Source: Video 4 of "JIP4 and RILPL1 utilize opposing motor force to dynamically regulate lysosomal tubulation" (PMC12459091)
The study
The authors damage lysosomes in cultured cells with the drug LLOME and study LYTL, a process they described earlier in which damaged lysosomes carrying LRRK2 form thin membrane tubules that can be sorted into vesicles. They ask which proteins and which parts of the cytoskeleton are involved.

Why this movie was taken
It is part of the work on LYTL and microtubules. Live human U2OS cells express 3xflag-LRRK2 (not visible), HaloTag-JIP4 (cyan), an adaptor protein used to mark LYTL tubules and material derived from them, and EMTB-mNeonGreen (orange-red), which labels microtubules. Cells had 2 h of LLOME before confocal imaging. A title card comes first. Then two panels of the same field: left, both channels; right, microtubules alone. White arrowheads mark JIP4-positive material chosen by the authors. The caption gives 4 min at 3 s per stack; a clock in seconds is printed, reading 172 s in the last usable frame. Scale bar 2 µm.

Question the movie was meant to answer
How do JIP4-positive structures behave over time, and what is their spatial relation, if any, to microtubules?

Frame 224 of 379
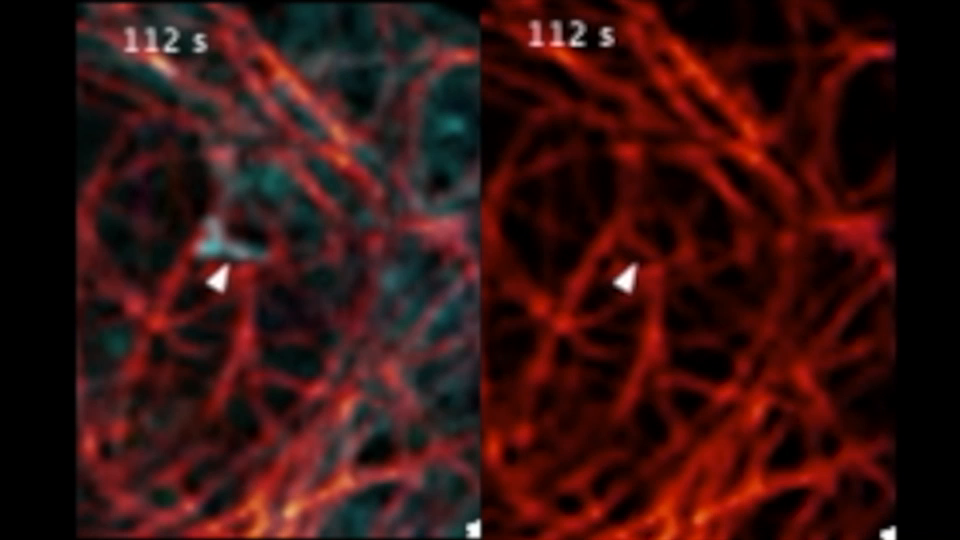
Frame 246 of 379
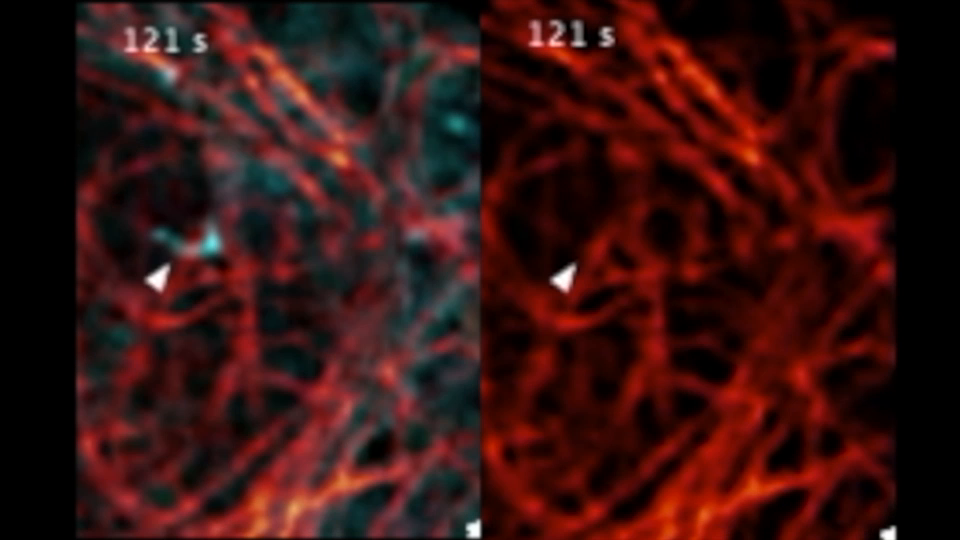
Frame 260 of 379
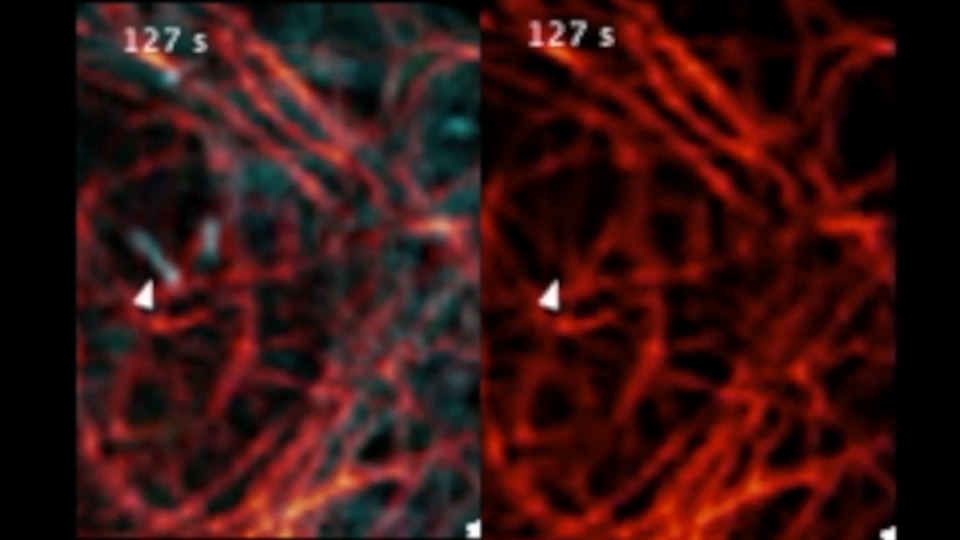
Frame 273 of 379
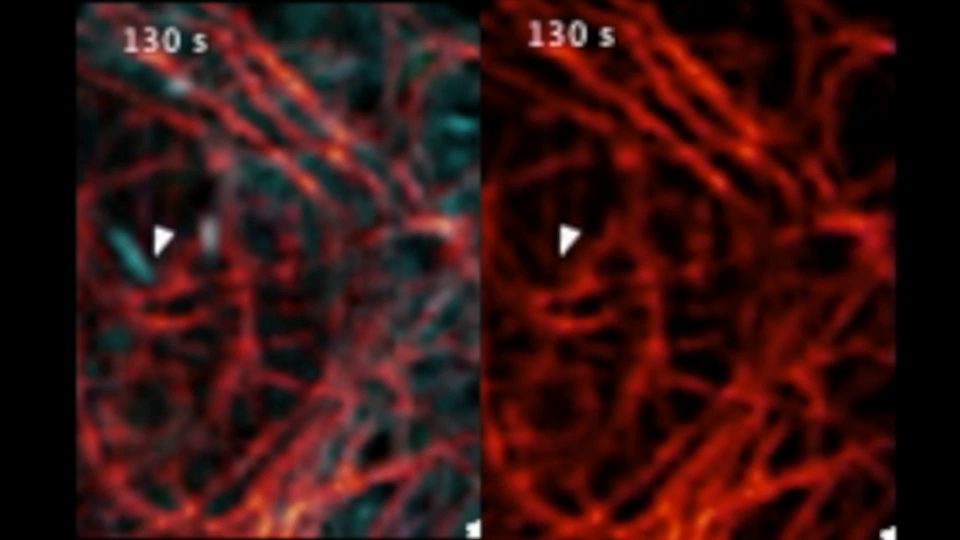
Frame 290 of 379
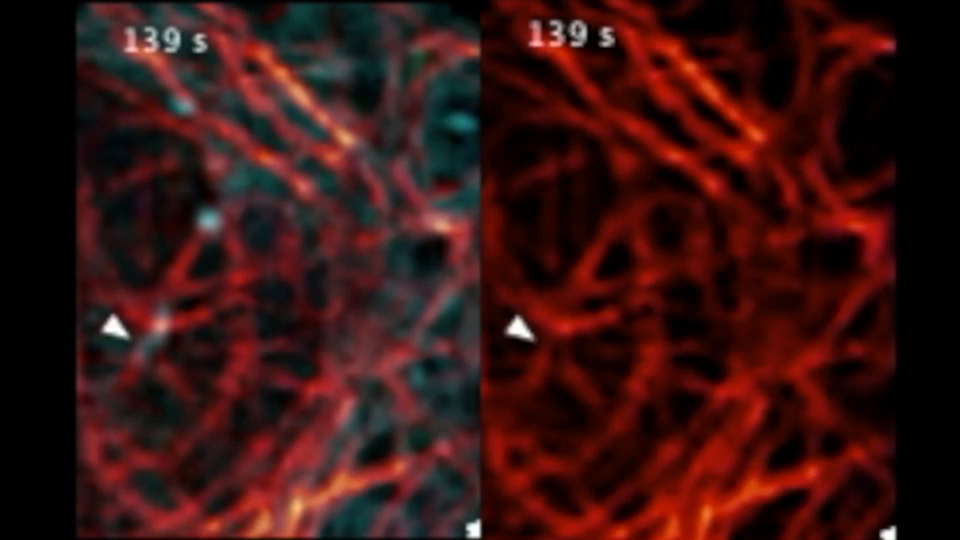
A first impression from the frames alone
The tubule appears to divide while one end is held and the other is drawn out. Frames: at 121 s a thin arm is continuous with a bright knob. By 124 s there is a rod a little over 1 µm long and an upright stub, with no JIP4 detectable between them. The gap persists at 127 s and widens at 130 s while the stub stays put. Known: pulling on a membrane tubule held at a fixed site can promote fission in other systems. Inference: motor pulling against a retained contact may cut LYTL tubules, so the tether would matter as much as the motor. An unseen thin neck, or two overlapping structures coming apart, remains possible.

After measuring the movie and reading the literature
A released lysosomal tubule comes apart in two
In one cell, a short JIP4-marked tubule already freed from its damaged lysosome separates into a mobile rod and a briefly still stub, but the movie cannot show when the membrane was cut or whether motor pulling cut it.

The tests that would show cutting by motor pulling cannot be run on this movie: there is no membrane or tether marker, one plane is shown, sampling is 3 s, and no split rate exists with motors blocked. What follows concerns one tubule in one cell.

The separation itself is real. At 121 s the marked JIP4 structure is a hooked object, a bright knob with a dimmer arm. Three seconds later it is a rod of about 1.05 µm and a stub of about 0.64 µm with background signal between them. The gap grows from 0.48 to 1.44 µm by 133 s. The stub moves 0.06 µm or less from 124 to 130 s while the rod moves about 0.9 µm, with negligible drift. The stub then moves too. Total JIP4 is similar on either side, though it varies widely from stack to stack.

This is not release from the lysosome, which the authors place at 72.5 s. It is a second division, or the parting of pieces already separate.

I could not date the cut. A dip to 0.51-0.60 of neighbouring signal sits at one kink in 7 of 7 stacks from 85 to 103 s, and is absent from the lone pieces at 124-133 s. That suggested an early pinch. The control went against it: JIP4 objects still in one piece dip to 0.61-0.65 here at 67-70 s and to 0.50-0.64 in Video 6. Uneven labelling may be enough. Pieces that meet, cross and part again do occur in Video 5, so overlap remains open.

Signs of pulling are weak. The object is bent just before it divides, and the later rod is about as long as the earlier arm. As the gap widens the rod lies on below-median EMTB signal at 130-133 s, but above-median at 124-127 and 136 s. The upper end extended and returned at 118 s. A held piece appears in 1 of 3 partings of released tubules.

Parting of released tubules occurs in 2 of 4 other movies. The one nocodazole tubule stayed whole, which gives no rate.

The paper prints this moment in Fig. S4E without marking the stub, marks two pieces in Fig. 8E, and already suggests that opposed forces favour fission, after a reviewer raised it. Motor-driven scission of anchored tubes is known in vitro. Little is left as new: one stub that stayed briefly behind.

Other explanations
1. Motor pulling against a retained contact cut it at 121-124 s (first reader). Probability 0.15. For: stub still for 6 s while the rod moves about 0.3 then 0.6 µm per 3 s; the upper segment keeps roughly one position from 79 to 115 s. Against: object hooked, not straight, at 121 s; the arm (1.19 µm) is no longer than the later rod (1.05-1.4 µm); rod at the 37th and 36th percentile of EMTB brightness at 130 and 133 s (but 75th-77th at 124-127 s and 91st at 136 s, so a microtubule is not excluded); the upper tip extended about 0.5 µm at 118 s and came back; a held piece was seen in 1 of 3 partings. 3 s sampling could miss brief tension.
2. Two already separate or abutting pieces that only disengaged at 121-124 s. Probability 0.4. For and against: see best explanation.
3. Fission at 121-124 s by ER contact or a fission protein, motors only moving the products apart. Probability 0.25. For: a continuous object at 121 s, two at 124 s. Against: no ER or fission marker.
4. Thin or out-of-plane neck after 124 s. Probability 0.17. For: single z plane (Fig. S4E legend), JIP4 is not a membrane marker. Against: widening gap and independent motion.
5. Display artefact, drift or repeated frame. Probability below 0.03.

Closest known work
Nearest opened: PMC12459091 (source). Same: prints this event, and proposes that opposed forces favour fission. Left as new: only that a stub stays behind briefly in this one event.
PMC11188082 (preprint, opened by keyword): sorted material travels on microtubules; no account of this split found.
PMC5576516 (opened by passages): motors pull and cut scaffolded tubes in vitro, with anchoring at the base as a condition. Same: pull plus anchor. Differs: reconstituted endophilin tubes.
PMC4021352 (opened by passages): longitudinal motor tension aids scission of transport carriers. Same principle, other organelles.
PMC5412567 (abstract only): ER contacts with spastin and IST1 promote endosomal tubule fission; alternative cutter.
PMC10998583 (abstract only): tensile force drives mitochondrial tail fission.
Bonet-Ponce 2020 and the 2022 ER paper, cited in the source for tubule sorting and ER control, were not found by my searches and not read.

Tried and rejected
Early dip as proof of a two-part tubule: rejected as proof after a check gave 0.50-0.65 in JIP4 objects still in one piece (the 67 and 70 s values merge the tubule with neighbouring signal). Lone rods also reached 0.81 at 148 s and 0.74 at 163 s.
First panel registration failed (correlation 0.23); a wider search gave 0.85 at 412,2 px. The blue channel alone was then used for JIP4.
Gaps in a check at 124 s and at 157-163 s are contaminated by an arrowhead or a bright fixed structure; 124 s was redone in a check. Signal totals at 88, 91, 142 and 145 s are not used: the arrowhead mask cuts the tubule, or the rod is split.
Drift as the cause: rejected. Nocodazole as a control for splitting: 1 tubule gives no rate.

